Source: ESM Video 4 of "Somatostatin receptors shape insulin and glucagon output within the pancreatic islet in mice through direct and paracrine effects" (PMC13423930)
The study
The authors image cAMP and calcium in alpha and beta cells of isolated mouse islets, and test how the hormone somatostatin (SST) acts on each cell type.

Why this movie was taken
It follows cAMP in one intact islet from a mouse carrying the CAMPER FRET sensor in all islet cells (goes with Figure 4). The frames show segmented cell masks, not raw fluorescence: each outlined patch is one cell, shaded by its normalised CFP/YFP ratio from white (low cAMP) to saturated red or blue (high cAMP). Hue marks cell type, but the sources conflict: the on-screen label gives beta blue and alpha reddish, while the supplement gives alpha blue and beta red. Single panel; printed clock 0 to 40 min; no scale bar. Glucose is 5.5 mM throughout; 100 nM GIP from 5 to 40 min, 100 nM SST from 15 to 25 min, then washout for 10 min, and 100 nM adrenaline at the end, used to identify cell types. The first frame carries a flashing-pattern warning overlay.

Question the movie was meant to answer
Does cAMP in alpha and beta cells change with each treatment, in which cells, and how much?

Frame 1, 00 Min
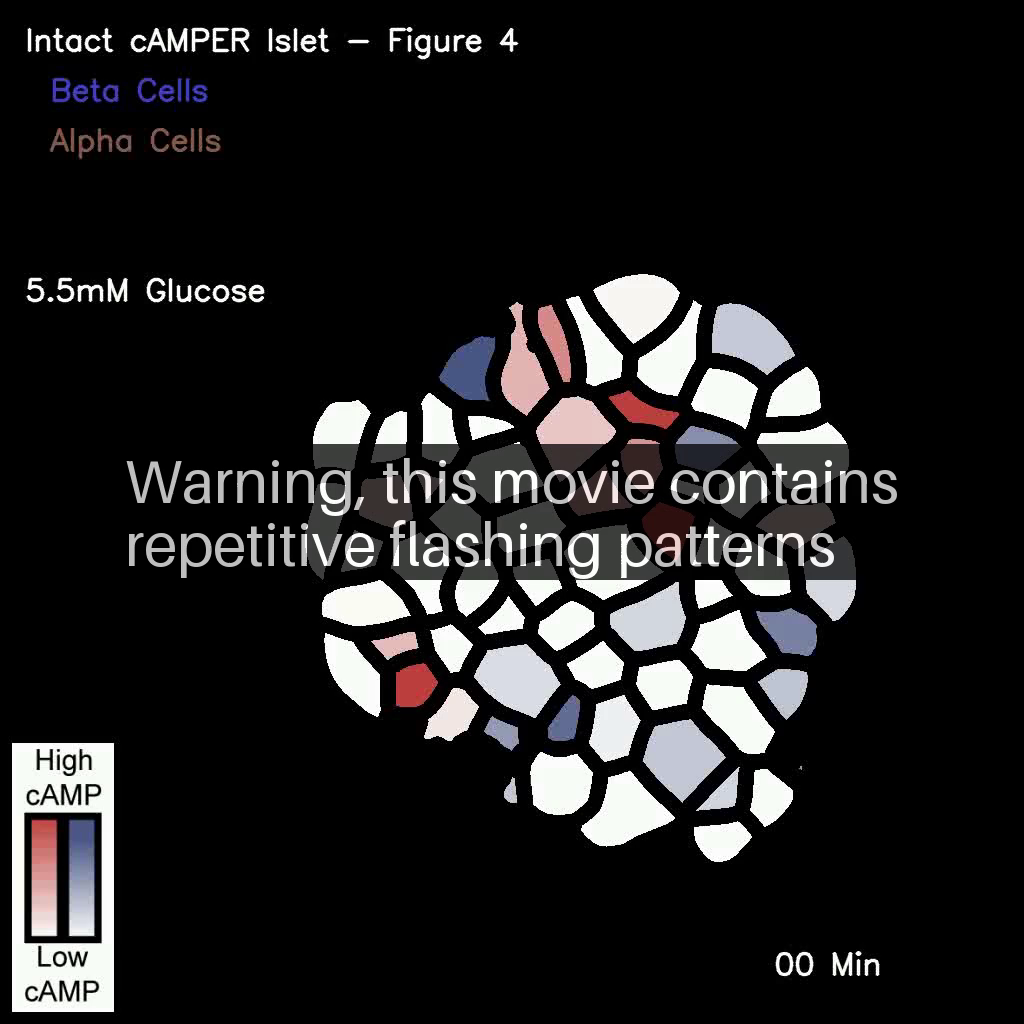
This is an intact mouse islet, a small endocrine organ in which insulin-secreting beta cells and glucagon-secreting alpha cells lie side by side, with delta cells supplying SST as a local brake. In both alpha and beta cells, cAMP acts through PKA and Epac2 to amplify hormone exocytosis. From other work, GIP receptors occur on both types and drive adenylyl cyclase through Gs, while SST receptors oppose it through Gi. The experiment asks whether SST can pull down GIP-raised cAMP, and in which cells. Adrenaline then serves as an identity test: it typically raises cAMP in alpha cells (beta-adrenoceptors, Gs) and lowers it in beta cells (alpha2-adrenoceptors, Gi). That should help settle which cell class is which, since the sources disagree.

At 5.5 mM glucose, before any hormone, most cells sit near the low end of the CAMPER scale. A minority of both classes is raised, some strongly, often beside low neighbours, so resting cAMP appears to be set cell by cell rather than shared across the islet. One class shows its raised cells in a cluster plus a small group at the margin; the other shows them more scattered. The lowest cells cannot yet be typed, and the warning overlay makes the central band unreliable. One frame cannot separate stable differences from fluctuation or ratio noise.

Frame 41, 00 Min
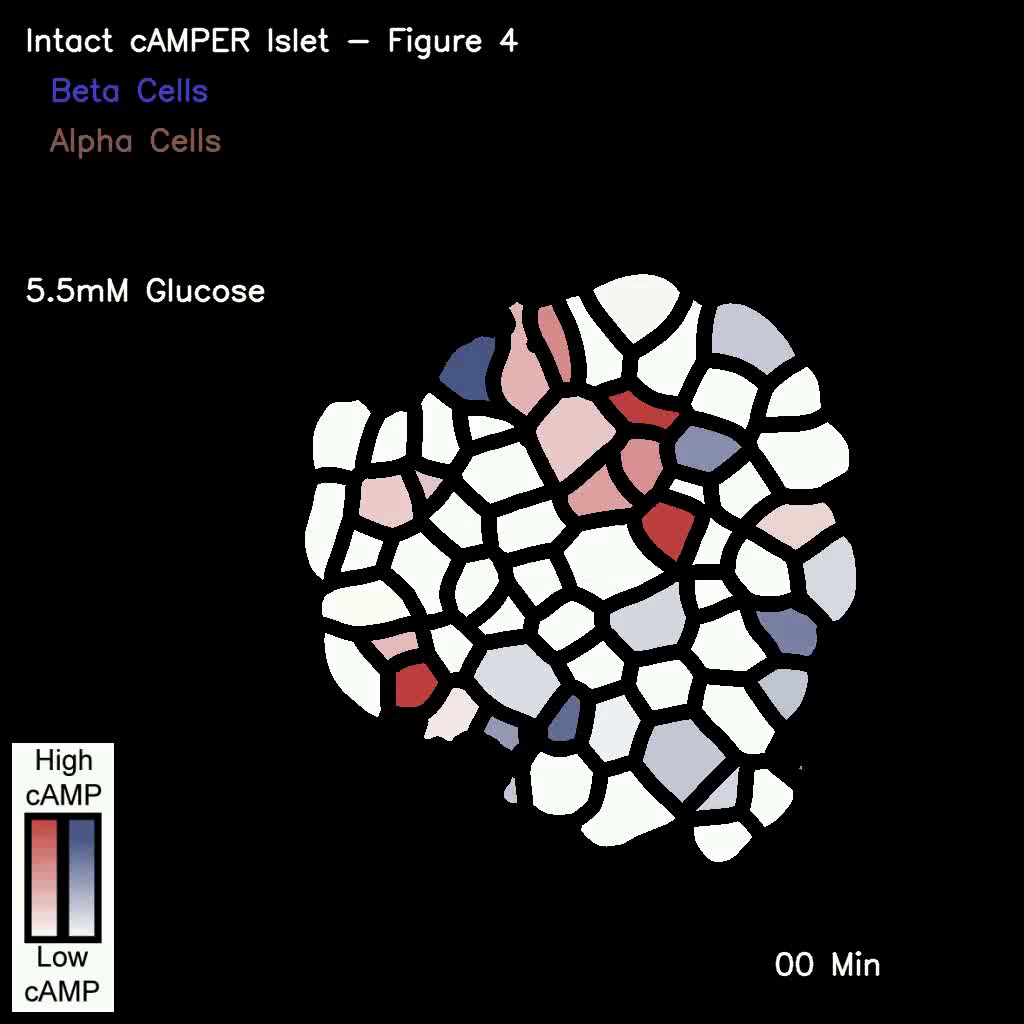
The islet is still at rest, and no cell outside the previously hidden band visibly changes its cAMP. The clock still reads 00 min, so this is the same baseline and cannot show whether the cell-to-cell differences last. I name the classes as the supplement does, against the on-screen label, until adrenaline tests them.

With the overlay gone, the central cells can be read. The raised cluster of beta-class cells runs from the edge into the interior as adjoining cells, two moderate and one near the top of the CAMPER scale, beside neighbours at the floor. Other beta-class cells sit apart on both flanks, mostly mildly raised, though one on the lower left is also at the top.

Thirteen cells of each class are clearly above the floor. Because beta cells usually predominate in mouse islets, many of the lowest cells are probably beta cells with little resting cAMP, which would leave room for GIP to raise it.

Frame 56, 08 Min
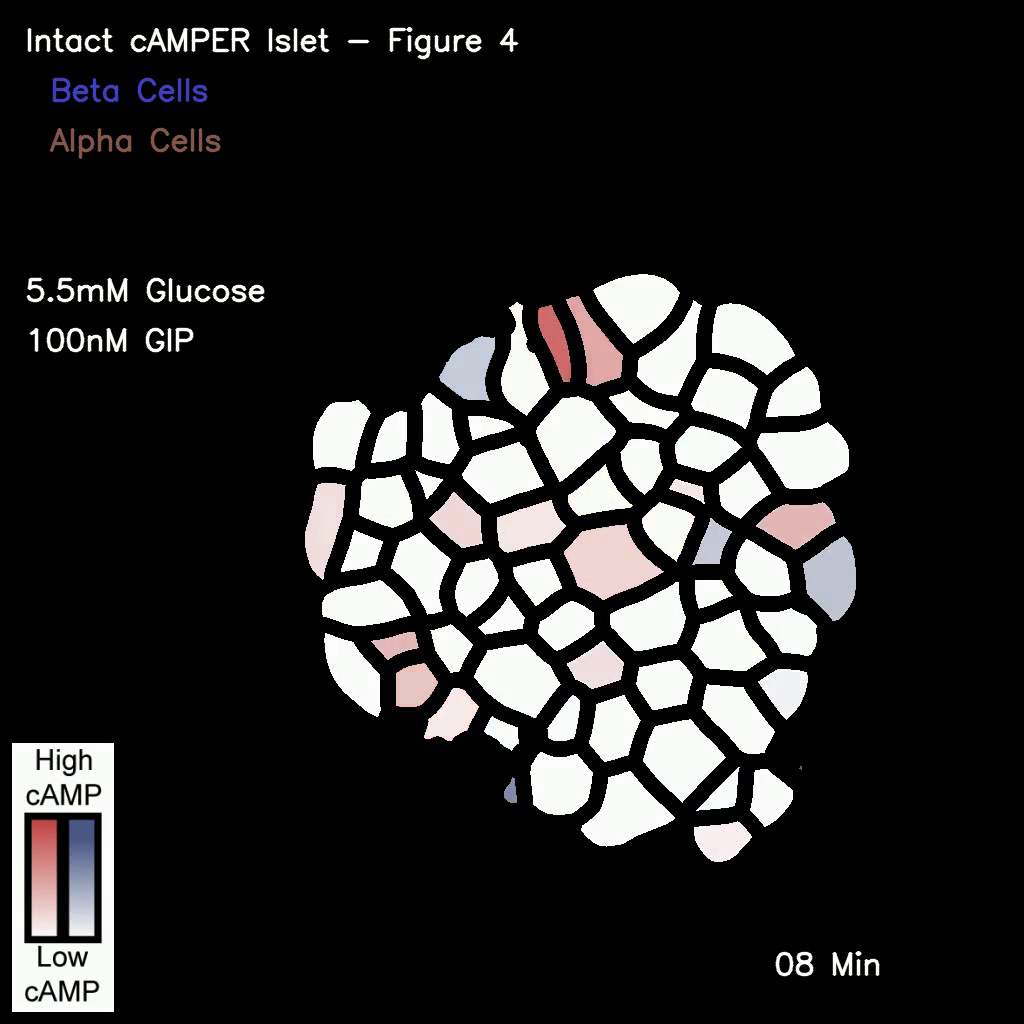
Resting cAMP in this islet drifts down before GIP can have had much effect: 26 cells stand above the floor at 0 min and 15 at 8 min. The alpha-class cell at the upper margin stays at the top of the CAMPER scale until 4 min, then falls unevenly. The strongly raised interior beta-class cell declines from 2 min to the floor by 7 min. The large cell beside it rises until 4-6 min, then fades, while a narrow beta-class cell at the upper margin stays moderate to high throughout. Each cell's cAMP therefore follows its own balance of adenylyl cyclase and phosphodiesterase activity. The shared decline may be settling under perfusion, with loss of local paracrine hormones, or ratio drift.

GIP is first labelled at 7 min, about two minutes after its stated 5 min, and no general rise is visible by 8 min; hormone delivery or receptor signalling may lag.

Several formerly lowest cells have since shown beta-class signal, which fits the guess that many low cells were beta cells.

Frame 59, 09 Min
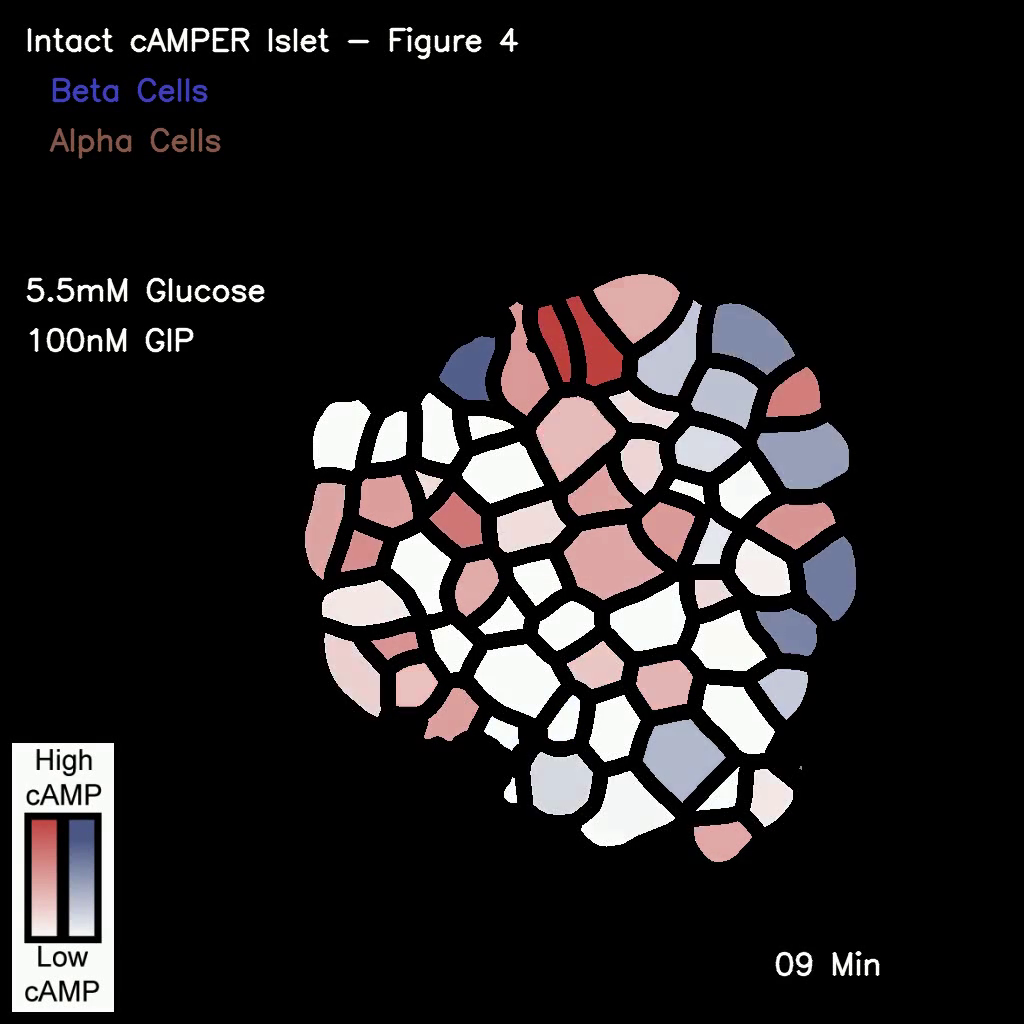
GIP now appears to be driving cAMP production in both cell classes, probably through Gs-coupled GIP receptors and adenylyl cyclase, after a lag of about a minute or more from its label. Beta-class cells lead: 21 of 39 are already off the floor by 8 min and 29 by 9 min. The two narrow ones at the upper margin reach the top of the CAMPER scale, and formerly low cells just inside them rise within the same minute. About half of the alpha-class cells follow in a later, sharper step, concentrated along the upper and right flank of the islet.

Hormone penetration from the surface could explain the peripheral alpha cells, but not interior beta cells responding before many marginal ones. Differences in receptor number, cyclase or phosphodiesterase activity probably contribute too.

The response is uneven: many central and lower cells remain at the floor, and one interior beta-class cell rises and then falls back. Patchiness argues against a uniform ratio shift, but whether the rise is sustained remains to be seen.

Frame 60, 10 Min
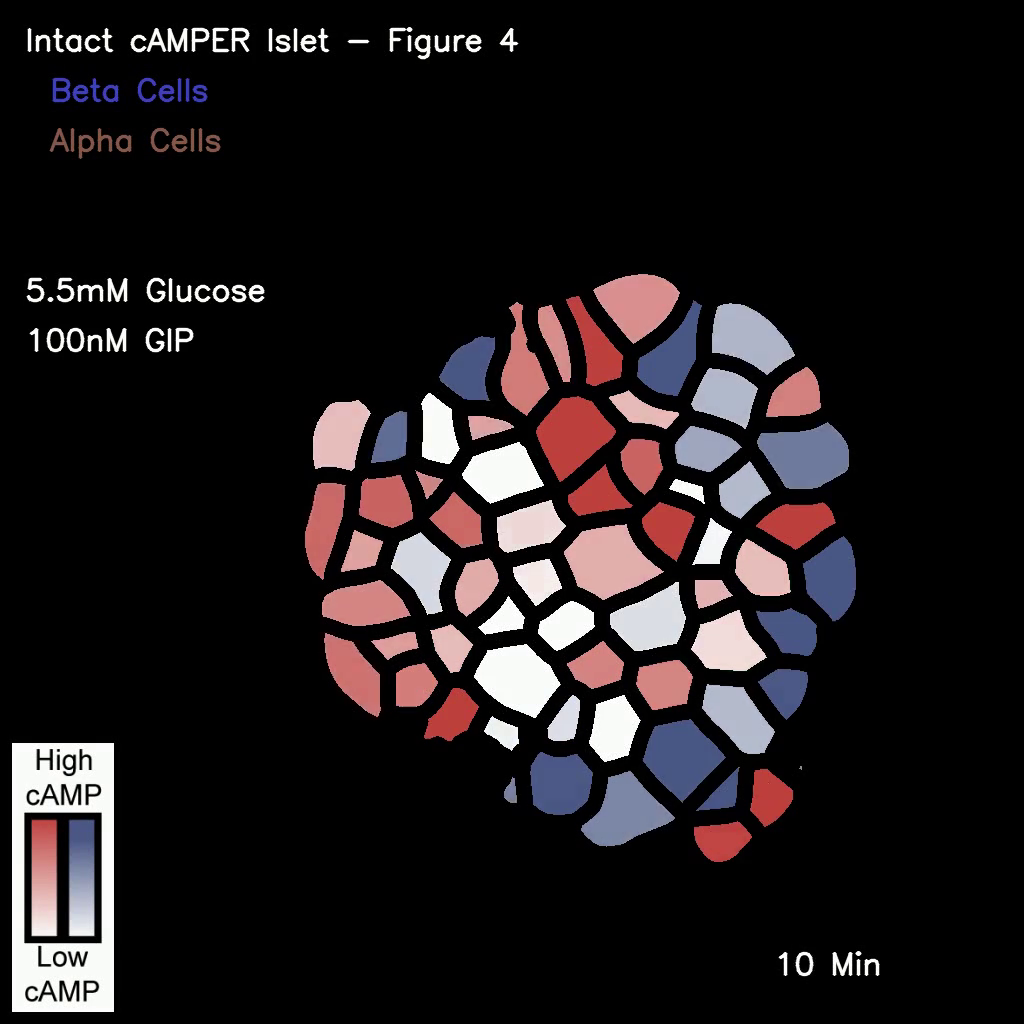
GIP-driven cAMP production is now recruiting most of the islet, in both cell classes, so the lower region's earlier silence was largely a delay. Along the lower margin, alpha-class cells that were faint or at the floor climb steeply, several to the top of the CAMPER scale, and two neighbouring beta-class cells saturate with them. An alpha-class cell on the left flank also rises sharply from the floor, while the beta-class cells inside the upper margin reach the ceiling.

Alpha-class cells respond most strongly at the edge; those identifiable deeper inside rise only faintly, and several central cells stay at the floor. That fits slow hormone penetration, though weak GIP receptor signalling or high phosphodiesterase activity could also explain it.

Not every rise holds: one narrow beta-class cell and one alpha-class cell at the upper margin partly fall back, perhaps through phosphodiesterase feedback or receptor desensitisation. Saturated cells could be rising further unseen.

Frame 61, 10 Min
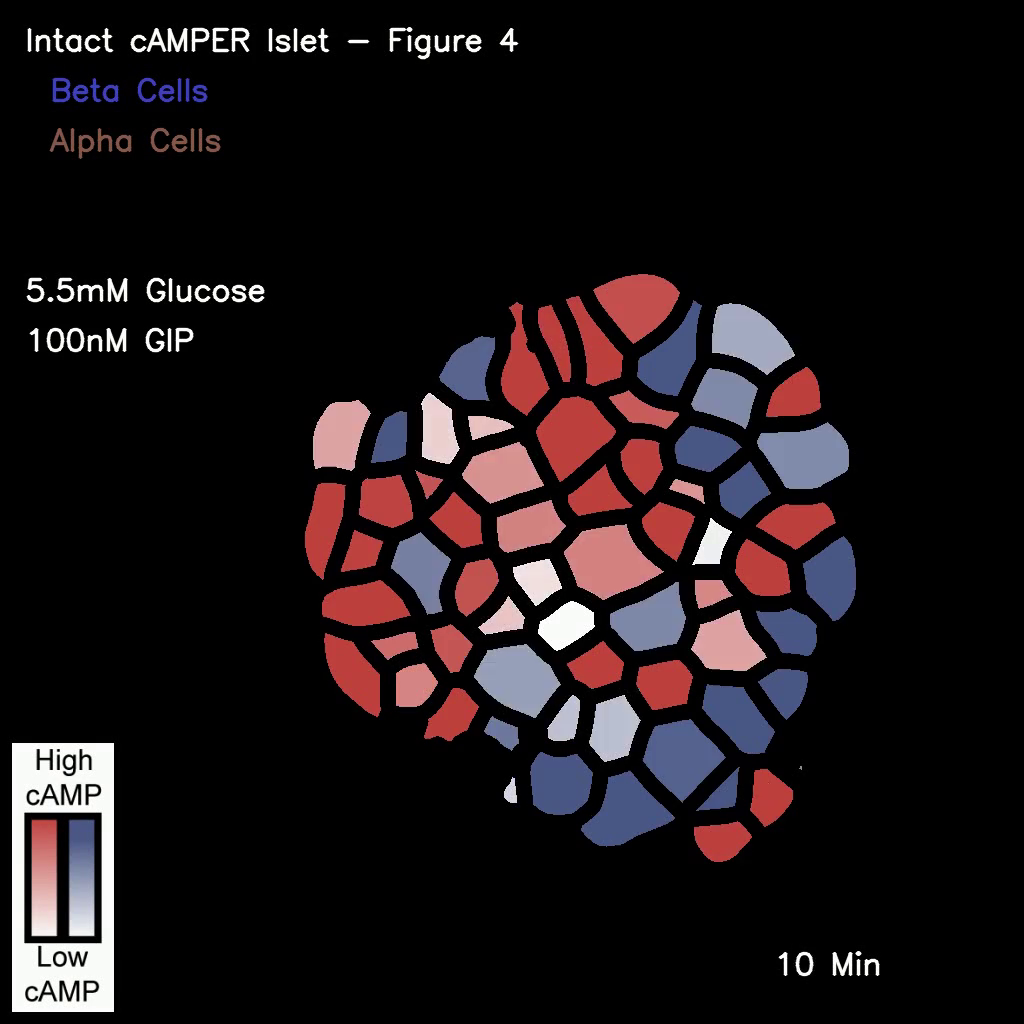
GIP-driven cAMP production now reaches the islet core, so the central silence was mostly delay rather than absence of GIP signalling. Within about half a minute, a large upper interior beta-class cell and a large lower alpha-class cell climb from the floor to mid-scale, and several smaller neighbours rise too. Beta-class cells reach the ceiling along the left flank and in a pair below the centre. Only one central cell stays at the floor, with a small one to its right barely above it; they may have few GIP receptors or high phosphodiesterase activity.

The edge-first pattern for alpha cells now looks too simple: at the upper right, inner alpha-class cells saturate while the outermost ones stay nearer mid-scale. Hormone penetration probably sets much of the timing, and each cell's own signalling capacity its height.

The narrow beta-class cell that had fallen back returns to the ceiling, which weakens desensitisation as its explanation. Saturation hides any further rise.

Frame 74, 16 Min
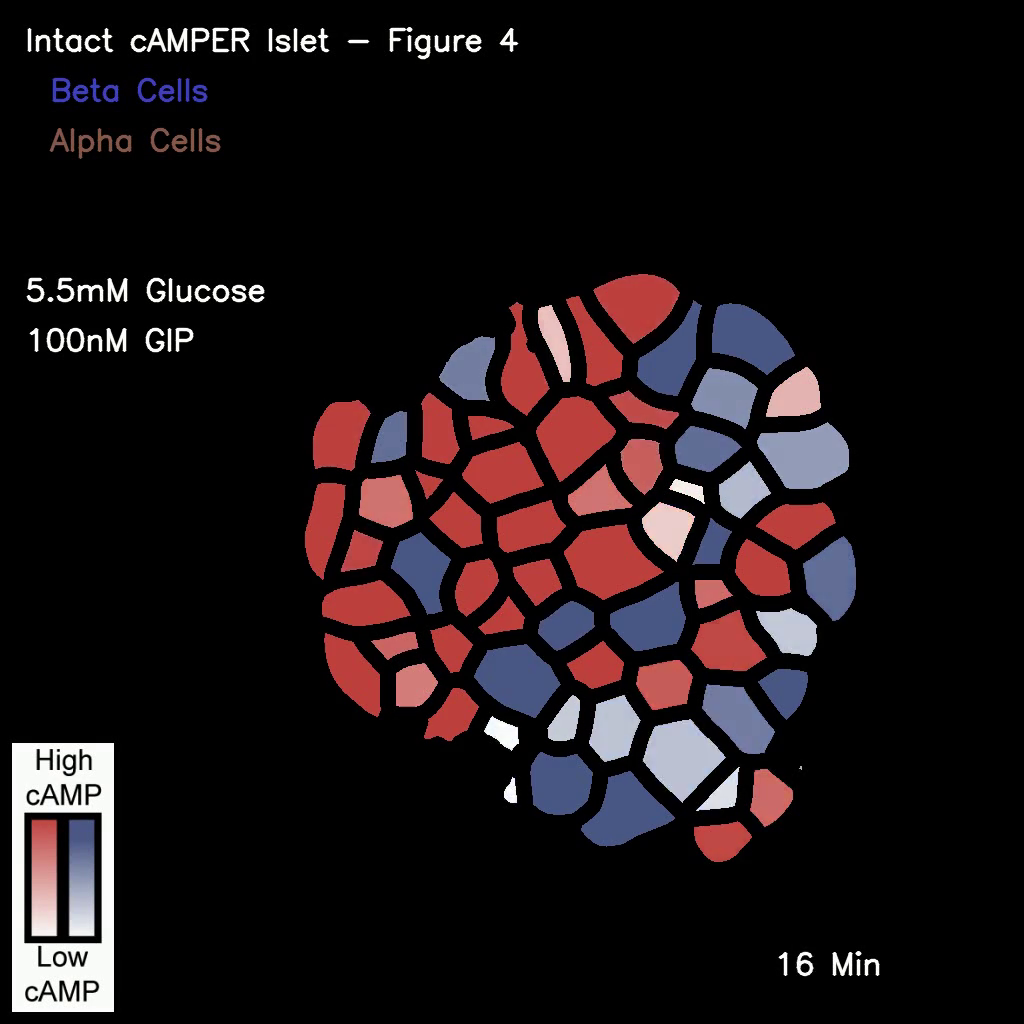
GIP first drives cAMP to an islet-wide peak at 11-12 min, when nearly every alpha- and beta-class cell is high. The two central holdouts prove to be alpha-class and reach the ceiling, one by 14 min and one by 15-16 min, so low GIP receptor number or high phosphodiesterase activity looks wrong for them; they were mostly late.

The classes then separate slightly. Beta-class cells hold as a group, near nine tenths of the scale, although a few on the right fall and one interior cell drops almost to the floor. Alpha-class cells become more variable from about 13 min: individual cells along the lower margin and upper right dip and rebound, but the class stays near eight tenths until a broader dip at the last moment, 16 min.

These losses precede SST's label, so added SST cannot be assumed to cause them. Early responders may be desensitising GIP receptors or raising phosphodiesterase activity through PKA, GIP-stimulated delta cells could be releasing SST, or the ratio may be noisy. GIP drive still dominates both classes, leaving room to see SST act.

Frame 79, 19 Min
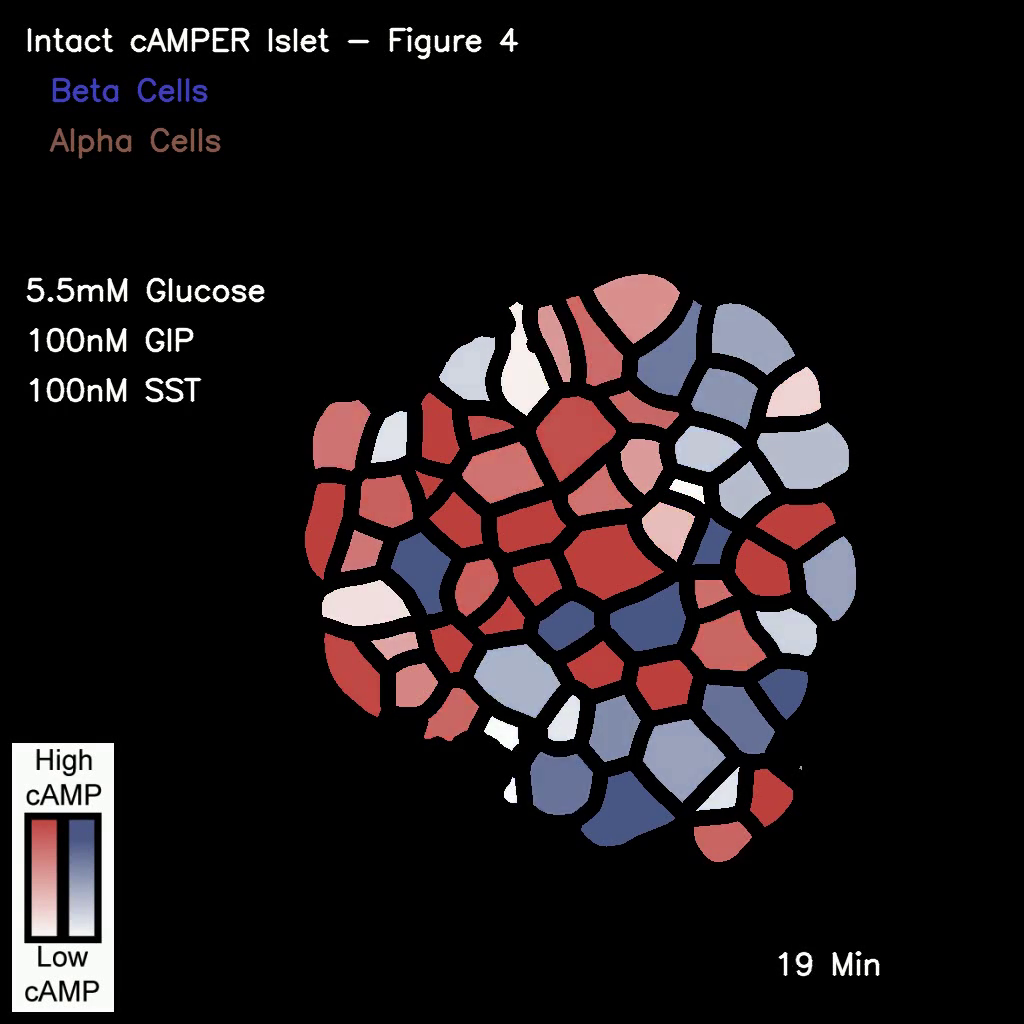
SST is probably starting to restrain cAMP production, and alpha-class cells react together. It is first labelled at 17 min; their class level holds at about three quarters of the scale or more until 18 min, then drops to little over half by 19 min. In the last half minute 17 of 25 lose cAMP and none clearly gains, along the lower margin, upper right and upper left alike, while a large lower interior one falls to a pale level. Several lower cells had been climbing again until 18 min, so this is not simply the earlier GIP drift continuing.

Beta-class cells begin to follow. One left-flank cell slides from the ceiling almost to the floor, a narrow one at the upper margin drops just as far, and 15 of 39 fall in that half minute, but most interior ones stay near the ceiling, where saturation could hide a modest loss.

Gi-coupled SST receptors inhibiting adenylyl cyclase would explain a fall in both classes. Two central alpha-class cells stay at the ceiling. A brief effect of the solution change is also possible until the loss is seen to last.

